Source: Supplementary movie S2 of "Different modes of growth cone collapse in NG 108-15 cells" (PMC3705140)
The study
The authors film growth cones, the motile tips of neurites, in cultured NG108-15 cells (a neuroblastoma-derived hybrid line with neuron-like features). They follow actin filaments and microtubules together to ask how the two systems behave as growth cones change shape and position, and measure growth cone position, area and number of filopodia.

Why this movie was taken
It is one of the example two-colour time-lapse recordings. Cells were transiently transfected with mCherry-LifeAct (red, F-actin) and EMTB-3XGFP (green, microtubules). The paper describes growth cones as having an actin-rich periphery, with a flat lamellipodium and filopodia containing actin bundles, and a central domain where microtubules splay out from the neurite. No drug or guidance cue is described for this recording. Single panel, both channels overlaid; laser scanning confocal microscope, 63x oil objective. A clock, apparently h:min:s, runs from 00:00:00 to 00:15:28, about 15 s per frame on average. Scale bar 5 µm.

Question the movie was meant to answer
How do the growth cone's F-actin and microtubules, and its shape and position, change over time, if at all?

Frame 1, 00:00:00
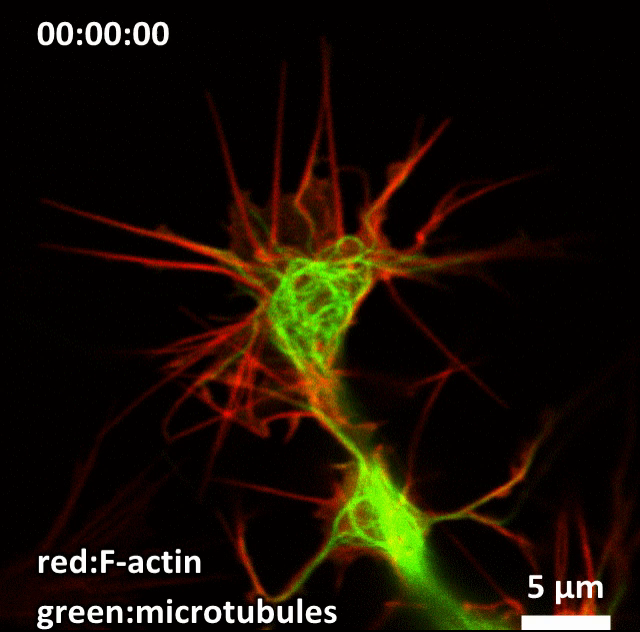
The neurite ends in a growth cone that is holding many directions open at once, with a compact microtubule core surrounded by long actin probes. LifeAct marks F-actin in roughly 10 µm filopodia and a thin lamellipodial veil between those at the front. EMTB marks microtubules, which enter through a narrow neck and curl into a tangle of loops in the central domain, about 5 µm across.

In other growth cones, actin polymerises at the leading edge and flows rearward, driven partly by myosin II. This flow tends to hold microtubules back, while adhesion and actin bundles let some advance and stabilise a direction. Looped microtubules have often been linked to pausing, so this cone may be paused, but one frame cannot show that.

A few microtubules already leave the core: some run along the bases of lateral actin bundles, and thin ones enter the frontal veil. Behind the neck, the neurite swells into a microtubule-dense region whose side branches contain both polymers, so they are more than simple filopodia; they could be nascent branches or remnants of an earlier growth cone.

The recording tests whether actin remodelling and microtubule entry change together as the cone shifts shape or position, without any added cue.

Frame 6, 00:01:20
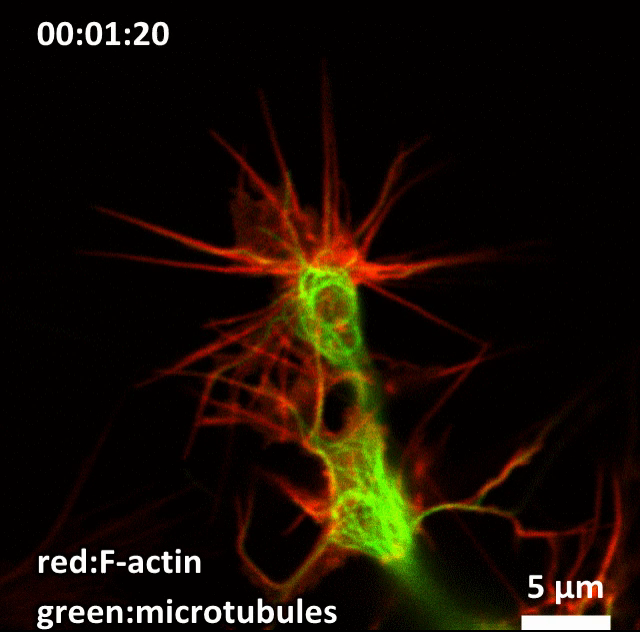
The growth cone is drawing inward: its actin and microtubule domains compact together within 80 s. The EMTB-marked core narrows steadily from about 6 to 3.5 µm, its front edge slips back by 1-2 µm, and its tangled microtubules end up curved around a ring. The left lateral filopodia lose about 2-3 µm of reach and LifeAct brightens where filopodial bases converge at the front, so actomyosin contraction with rearward flow is a likely cause, though myosin is not labelled and weakened adhesion could contribute.

The retreat is not uniform. The front-left veil spreads outward until about 48 s, then partly withdraws, while a few microtubules still run into it and along a neighbouring filopodium. Behind the cone, microtubules from the proximal swelling splay forward into the neck as a dark gap opens there, either a separation between strands or a vacuole.

The earlier suggestion of a pause now fits less well than active contraction.

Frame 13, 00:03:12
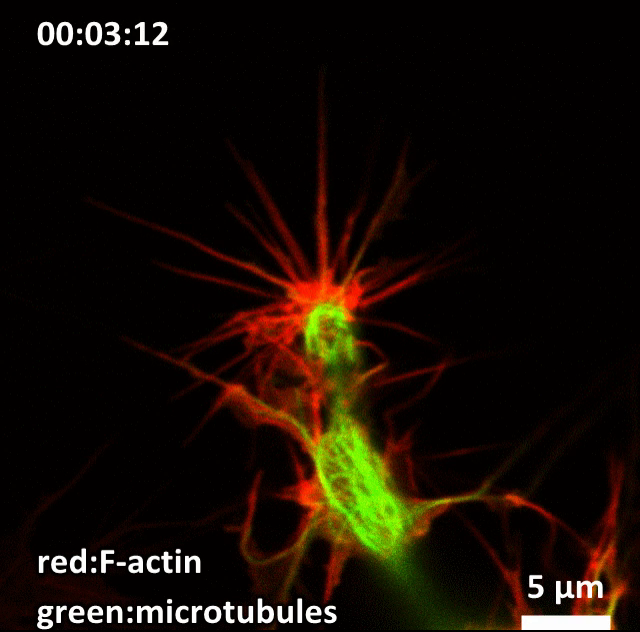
The growth cone loses its frontal veil and then pulls its core back, so collapse of the actin periphery precedes microtubule retreat here. The veil folds into a dense LifeAct hub by about 02:08, and the microtubules that ran into it disappear. The front of the core hardly moves until 01:52, then retreats about 2 µm, fastest near the end. Its rear stays put, so the core shortens from about 5 to 3.3 µm and its curved microtubules are packed tighter, probably by actomyosin contraction.

Several filopodia keep their tips nearly in place while their bases retreat, suggesting adhesion, whereas others on both sides shorten. EMTB signal persists along one front-right filopodium.

Behind the cone, the dark gap closes as the flanking strands draw together, making a vacuole less likely. The proximal swelling narrows and elongates, aligning its microtubules. Beside it, loose left-hand actin processes consolidate into one microtubule-containing branch, so contraction at the tip does not stop side-branch remodelling.

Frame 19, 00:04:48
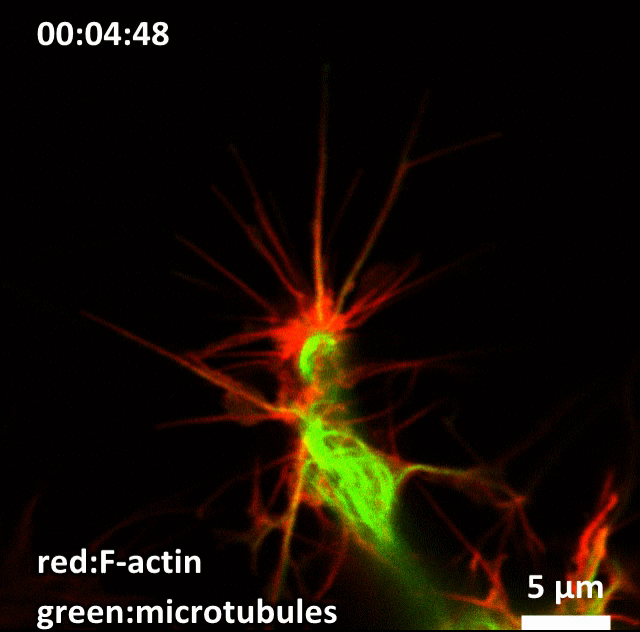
The neurite now shortens from both sides of its neck: the growth cone's microtubule core keeps retreating while the swelling behind it moves forward to meet it. The core front slips back about another 2 µm, toward the LifeAct-rich hub's rear. Its ring of curved microtubules opens into a crescent by 04:00; the far strands may have depolymerised or lifted out of the confocal plane, as the blurred neck allows.

The swelling tilts, and its leading shoulder and right-branch base both shift about 2 µm toward the cone, nearly all after 03:28. Its leading tip meets the base of the left branch, where LifeAct gathers around 04:00. That branch then straightens and extends 2-3 µm with EMTB along it. Traction by the branch could drag the swelling forward, and so could actomyosin shortening of the neck; force is not measured. Microtubules in the swelling bow into loops meanwhile, suggesting axial compression.

Actin at the tip is still growing selectively: the EMTB-positive front-right filopodium lengthens and forks, while a long left one withdraws about 5 µm. EMTB also strengthens along the central filopodium, probably marking microtubule entry. So this is retraction with redistribution, not uniform collapse.

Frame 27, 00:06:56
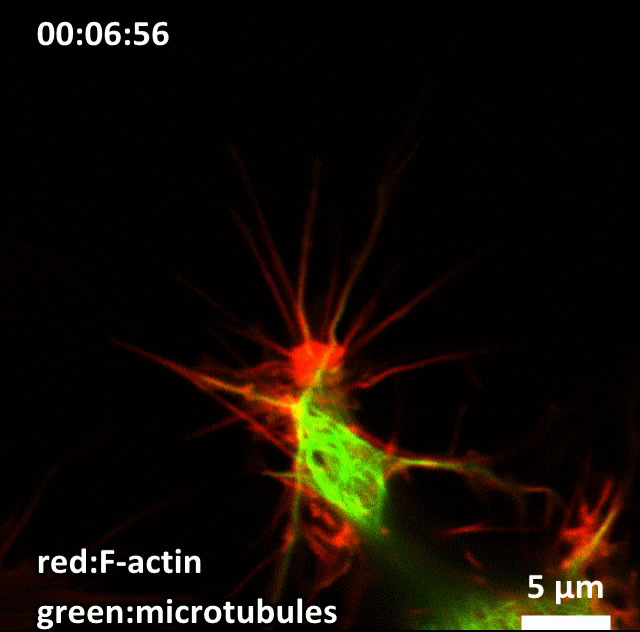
The growth cone loses its separate microtubule core, leaving a compact actin hub tethered by a thin EMTB strand to the swelling behind it. The crescent breaks up and unbends around 05:36. By 06:08 its microtubules form a curved bundle continuous with the swelling, which then thins sharply by 06:40. They were probably straightened and drawn back, with some depolymerisation; EMTB cannot separate these from loss of focus.

The hub slides back nearly 2 µm while the swelling hardly moves, so the gap between them roughly halves. The hub also rounds up, consistent with continued actomyosin contraction. The central filopodium loses about 5 µm at its tip and the front-right one its fork, yet EMTB persists in the latter.

The swelling's microtubules spread into open loops, with strands running into both side branches. The left branch shortens by about 2 µm, so its earlier extension was not sustained, but its base keeps strong EMTB. The swelling, rather than the tip, is becoming the microtubule hub.

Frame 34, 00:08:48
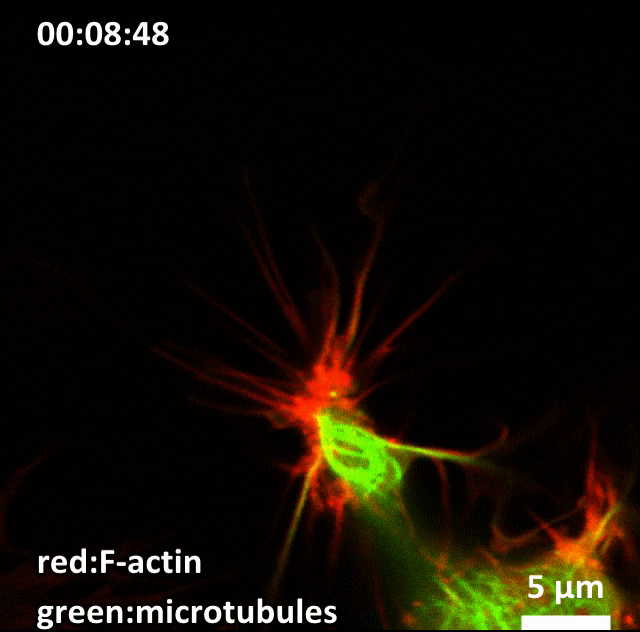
The contraction now reaches the swelling behind the tip: its microtubules are compacted into nested loops while the actin hub closes onto them. The swelling shortens from about 8.5 to 6 µm, its front moving back and its in-focus rear moving forward, as its open mesh becomes a tight oval coil. Actomyosin shortening could do this, though part of the rear may have lifted out of focus. The hub slides back nearly 2 µm, and the EMTB tether shrinks to a small spot at its rear. Behind the blurred neurite, the microtubule-rich margin of what is probably the cell body comes about 2 µm closer, by spreading or by settling into focus.

Microtubule support becomes selective. The left branch loses its EMTB strand by 08:00, leaving a fan of actin filopodia. The right branch reaches, or at least overlaps, the cell body's actin-rich corner around 07:44; its distal part then bends and breaks up, and EMTB withdraws by about 2 µm, but a bright, straight bundle stays near its base. The rear-left process kinks around 08:00, then straightens, probably under renewed tension.

At the tip, the central filopodium shortens by 4 µm or more, mostly before 08:00, and bends as it does so. The front-right one curls distally, suggesting slack after weakened adhesion. So the retraction persists, but side branches differ in whether they retain microtubules.

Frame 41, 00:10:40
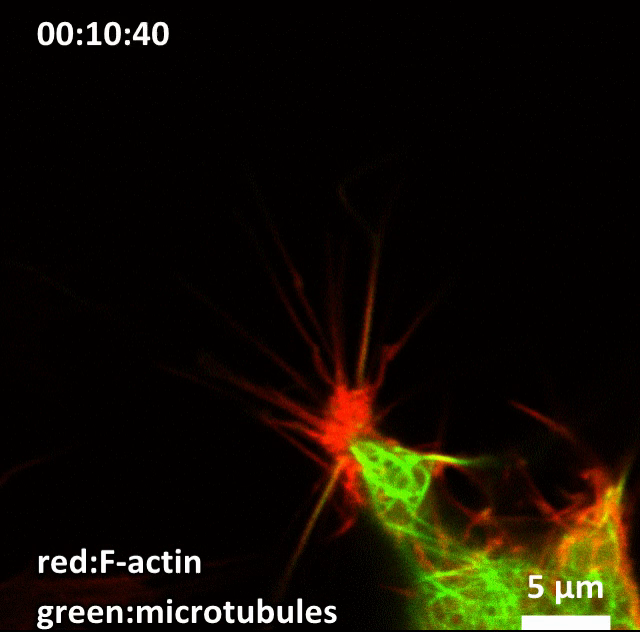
The gap between the tip and the larger microtubule-rich region behind it, probably the cell body, now closes from both sides. Hub and swelling slide back together by about 2 µm, so the neurite is shortening rather than the swelling compacting further, while the cell body's concave margin advances by about 1 µm. From about 09:30 the coil reopens into a looser mesh, and by 10:40 its microtubules join those behind through a formerly blurred stretch. Settling of the neurite into the focal plane could explain part of this as well as new growth.

Small LifeAct bulges travel inward along two front filopodia, about 4-5 µm, at roughly 4 µm/min on the left and 2.5-3 µm/min on the right. This fits rearward actin flow, but the right one ends as a visible hook by 10:40, which favours a moving fold in a slack filopodium there. Several distal tips hardly move while their bases retreat, suggesting lingering attachment.

The right branch's EMTB bundle shortens by about 2 µm because its base moves outward along it while its distal end stays put, so the swelling is probably overrunning the bundle rather than the bundle depolymerising from its tip. The rear-left process and front-right filopodium keep EMTB, the latter straightening after its base briefly hooks, so microtubule support remains selective.

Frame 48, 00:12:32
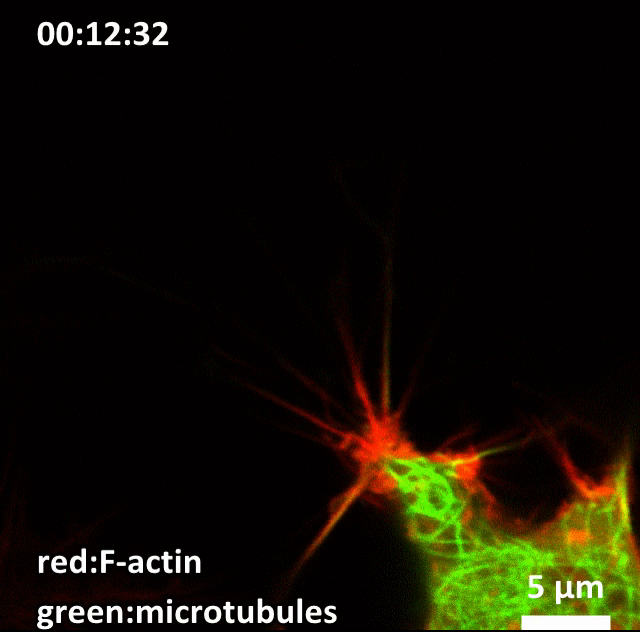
The retraction carries the former growth cone onto the shoulder of the presumed cell body. Hub and swelling move back together by another 2 µm or so, mostly after 11:12, and the EMTB network stays continuous through the short neck, so the neurite is still shortening as a unit. The hub becomes smaller and lumpier as several front filopodia fade.

Anchored processes may now be stretched. The front-right filopodium keeps its distal position while its base recedes, so it lengthens by about 1 µm. The rear-left process keeps its course as its base shifts back and sideways, lengthening little where its end can be followed, but LifeAct roughly doubles along its middle. Both fit retraction fibres under tension, though tension is not measured.

One LifeAct bulge on a left filopodium travels into the hub at about 4 µm/min, again fitting rearward flow. Between swelling and cell body, loose actin processes align into arcs along the concave margin by 11:44. EMTB-positive strands run along some of these arcs from about 10:56 to 12:00, then disappear, so microtubules enter the bridge only briefly. LifeAct then gathers at the right branch's base, whose EMTB bundle tilts outward and thins without disappearing. Actin is thus being reorganised there, possibly by local contraction.

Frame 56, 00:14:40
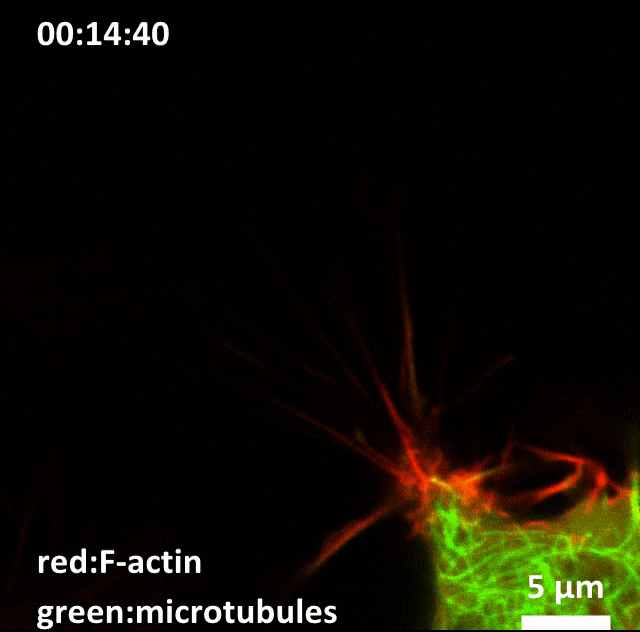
The swelling is now largely absorbed into the shoulder of the presumed cell body, bringing the growth cone's retraction close to complete. Between 12:48 and 13:20 its EMTB-marked ring collapses into a dense narrow knot, which remains as a short column continuous with the cell-body network. The LifeAct hub moves back about 3 µm overall, fastest during that collapse, and closes toward the right branch's base, capping the column with actin. Continued actomyosin contraction could do this; depolymerisation or focal shift could account for some of the lost loops.

Microtubule support also seems to weaken in the surviving processes. EMTB falls by nearly half along the rear-left process, which broadens distally in LifeAct, and fades along the right branch, though both markers dim overall, so bleaching may contribute. Several left filopodial tips still lag behind, probably attached.

Beyond the right branch, the cell body's straight actin spike slants across the concavity, its tip meeting or overlapping that branch from about 13:04. It stays straight until 13:52, then bends over by 14:24, as LifeAct bundles arch across the concavity. Folding of slack processes or new bundling could explain this, so actin remodelling continues locally.

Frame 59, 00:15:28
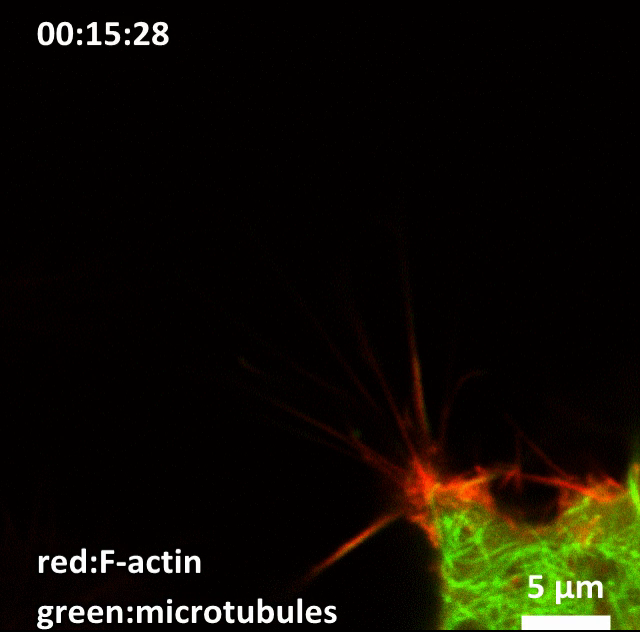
The retraction has nearly stopped, and the cell body is absorbing the growth cone's remains. The LifeAct hub shifts by only about 0.5 µm, while the EMTB-marked knot beneath it opens between 14:56 and 15:28 into a mesh merging with the cell-body network. Its microtubules are probably spreading into the wider shoulder, although focus could contribute.

Actin is still reorganising at the concavity. The lower LifeAct arch breaks away by 15:12 and shortens toward the far shoulder, which bulges inward as microtubules appear near its edge. The upper bundle meets the right branch, so actin now bridges the gap; contact or mere overlap could explain this. That branch keeps its EMTB strand, so its support has not continued to fade.

The rear-left process narrows into a straight bundle with some EMTB, consistent with renewed tension. Filopodia still mark the old territory: the front-right one keeps EMTB along its shaft, although its faint distal fork fades or withdraws by 1-2 µm, while a short neighbour curls and withdraws by a similar amount.

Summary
The growth cone spreads with an actin periphery and steers by which microtubules it admits from its central domain. Here it lost its spread form and merged with the presumed cell body. At 00:00:00 a looped microtubule core sat behind a thin veil and filopodia about 10 µm long. The core narrowed by 01:20. The veil folded into a dense LifeAct hub by about 02:08, and the core front then retreated faster. The neurite shortened from both sides: until 06:56 the swelling behind the cone moved forward about 4 µm, mostly between 03:28 and 04:48, and from about 05:36 to 12:00 the cell body's margin advanced about 5 µm, partly perhaps by coming into focus. By 06:56 the separate core was gone, its microtubules probably drawn into the swelling, with some depolymerisation. That swelling coiled by 08:48, partly through focus change, and reopened by 10:40. From then on hub and swelling slid back together, and between 12:48 and 15:28 the cell body largely absorbed the swelling. Filopodia shortened or faded, though several held their distal positions. Actomyosin contraction with weakened adhesion is the likely cause, as in Xenopus axons whose spontaneous retraction is rescued by blocking myosin II [PMC3907036], but neither was labelled here. Late actin remodelling bridged the adjacent concavity.

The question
Both systems changed greatly, and together. F-actin went from a veil with filopodia to a compact hub with fewer, fainter filopodia, while microtubules went from a broad core to a network merged with the presumed cell body. The cone shrank and its front moved back roughly 15 µm in 15.5 min, just under 1 µm/min on average. Compare 00:00:00, 03:12, 04:48, 08:48, 12:32 and 15:28. Veil loss preceded the fastest core retreat, but the core was already narrowing, so neither polymer clearly led. The movie answers how they change clearly for this one retracting cone, but does not answer why, or how advancing cones behave. In another two-colour recording of the same study a cone keeps a broad veil and extends over 8 min, so imaging both polymers does not by itself force retraction.

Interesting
1. The front-right filopodium keeps EMTB signal from 03:12 to 15:28 as the cone collapses behind it. Its microtubules may be locally stabilised, or held by adhesion. Persistence is fairly certain, since its EMTB stays clearly above that of actin-only filopodia; stabilisation is not, since EMTB itself may stabilise microtubules when highly expressed. Imaging EB3 comets and an adhesion marker with low-level labelled tubulin would test this.

2. Microtubules loop and coil as the swelling is squeezed between the retreating cone and the approaching cell body, then reopen. Compressive buckling could let the cell recycle intact polymer. My confidence is moderate, because focus changes contribute. Photoactivated tubulin marks in z-stacks would separate transport and bending from depolymerisation; blebbistatin would test for myosin II.

3. LifeAct bulges move inward along filopodia at about 2.5-4 µm/min around 09:04 to 12:16. They could be actin carried by rearward flow, or folds in slack membrane; one ends as a visible hook, which favours a fold. My confidence in flow is low. Actin speckles alongside a membrane marker would distinguish them.

